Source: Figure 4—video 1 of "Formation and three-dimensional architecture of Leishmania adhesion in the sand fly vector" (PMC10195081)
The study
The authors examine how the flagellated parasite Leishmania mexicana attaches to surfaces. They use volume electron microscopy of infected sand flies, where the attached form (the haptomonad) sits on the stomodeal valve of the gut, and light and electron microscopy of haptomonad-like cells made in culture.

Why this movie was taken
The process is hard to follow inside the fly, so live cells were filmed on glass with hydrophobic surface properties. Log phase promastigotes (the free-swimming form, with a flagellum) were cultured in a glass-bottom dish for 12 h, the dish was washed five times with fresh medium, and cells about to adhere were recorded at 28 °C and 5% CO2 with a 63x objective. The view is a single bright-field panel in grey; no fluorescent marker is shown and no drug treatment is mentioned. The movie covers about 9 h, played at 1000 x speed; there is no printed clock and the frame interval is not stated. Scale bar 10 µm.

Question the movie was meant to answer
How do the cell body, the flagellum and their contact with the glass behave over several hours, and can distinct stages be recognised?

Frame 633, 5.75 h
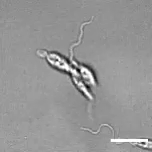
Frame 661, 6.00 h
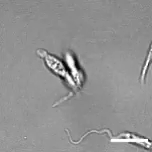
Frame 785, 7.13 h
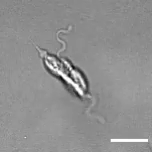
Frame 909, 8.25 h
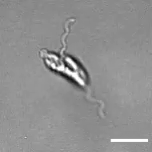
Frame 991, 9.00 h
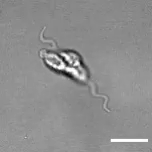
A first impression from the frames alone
The pad puts out and loses a thin filament of up to about 4 µm. The filament first appears during the largest swing of the cluster, straightens to about 4 µm by 7.13 h, then shortens and thins until it is gone by about 8.06 h. It is finer than neighbouring flagella and points away from the body. Possible readings are a membrane tube pulled out by load, an exploratory adhesive process, or a remnant of the flagellar tip released from the pad. It lasts for more than an hour after the pull, which is long for a purely elastic tether unless its end is stuck to the glass.

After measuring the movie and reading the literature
A settling parasite's pad briefly extends a spike
In one settling Leishmania cell, a short spike appeared at the adhesion pad just after the cell's largest swing and disappeared about an hour later; it may be a leftover end of the cell's own flagellum.

What decides the nature of this spike, a flagellar or membrane marker, is absent from the movie, and my own test of the most attractive explanation did not confirm it.

A Leishmania cell settling on glass loops its flagellum, anchors, and shortens the flagellum into an adhesive pad. The first reader saw a thin filament of up to 4 µm leave the pad and fade. One such event, in one cell, is real. It is traced in none of seven usable frames at 747-759 and in all seven at 761-775, so it is first clear at 6.91 h. It is rarely traced after frame 867, a life of about one hour. Its median reach from the pad centre rises from 2.4 to 3.2 µm, then falls unevenly to 2.0 µm. That is at most about 1.8 µm beyond the pad edge. The extra length behind the 4 µm figure is visible by eye at frame 785 but no stronger than blank background.

It appears just after the largest body swing of frames 551-991, from 39° to 86° and back. One swing and one spike show coincidence only. The tip travels about 3.3 µm with the returning body, so a tip stuck to the glass is unlikely.

Enlarged images look like a ring at the pad, then an open hook, then a rod. This suggests that a residual flagellar end came free from the loop. Measuring the rim did not establish the opening: its upper and right parts were already near background before the swing, and the brightening on the left is what rotation alone could give. The spike is also dim at first and brighter later, and it tapers. In favour, its base has nearly the width and contrast of the cell's early flagellum, whereas streamers in another movie are far weaker than their flagellum. I put a flagellar end at about 50%, a membrane tube at about 24%, and an edge-on view of the pad at about 13%.

The source paper describes loops, shortening, streamers and residual distal flagellum by SEM. Its own 480 min panel shows a faint unlabelled projection, and supplement 2 shows that short cells keep a short axoneme signal. It does not describe this event in the passages read. Neither other live movie opened reaches this stage, so repetition is untested. Related adhesion papers opened gave no such event in the passages read.

Axoneme, PFR and membrane markers followed through stage 4 would decide. A spike lacking axoneme and PFR would refute my preferred reading; spikes in unswung cells would refute a role for the swing.

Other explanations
Membrane tube or streamer forming the whole spike (about 24%). For: streamers occur in this system; the spike emerges dim, tapers and lengthens for some minutes after the swing peak. Against: in Fig4-video2 streamer ridge strength is ~2.5-4.6, near its blank level of 1.7-2.1, against ~17 for the flagellum, while the spike base (10-15) is about equal to this cell's early flagellum (10.7). The two movies differ in optics, and the base may include pad light.

Ring or plate of the pad seen edge-on after rotation (about 13%). For: a rod precedes the ring at 501-525; the cell turned ~45° at the time; rim opening was not confirmed. Against: tapered pointed end, and the spike persists after the body returns to ~50° and then ~40°.

Exploratory adhesive process (about 5%). No direct test.

New flagellum (about 4%). Against: it disappears.

Tether with tip stuck to glass (about 3%). Against: tip moves ~3.3 µm.

Neighbour's flagellum (about 1%). Against: those are separately visible.

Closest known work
Nearest: PMC10195081 (opened, source). Same cell and movie; reports loops, flagellum shortening, SEM of residual distal flagellum, and streamers. Left as new: only the timing and course of one late, transient spike at the pad, just after a swing.
PMC11322530 (opened, passages): same group and set-up with tagged adhesion proteins; adhesion point fixed, flagellum disassembles. No spike in passages returned; its movies not viewed.
PMC11520290 (opened, passages): Crithidia flagellum shortens at a fairly constant rate until around 2 h after adhesion. No spike in passages returned.
PMC6879719 and PMC4870996 (abstracts only): flagellar disassembly in Leptomonas; flagellar membrane fusion in T. brucei.

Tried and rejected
Pooled-blank trace threshold: blank contained passing flagella, threshold too high; redone with per-frame blank. Two automatic ring scores did not discriminate. Rim profile with hand-set centres: did not confirm ring opening, and its 701-745 width values are not usable. My earlier statements that the ring opening was shown, that the spike appears at full thickness, and that it shortens monotonically are withdrawn. Drift and repeated kept frames rejected.

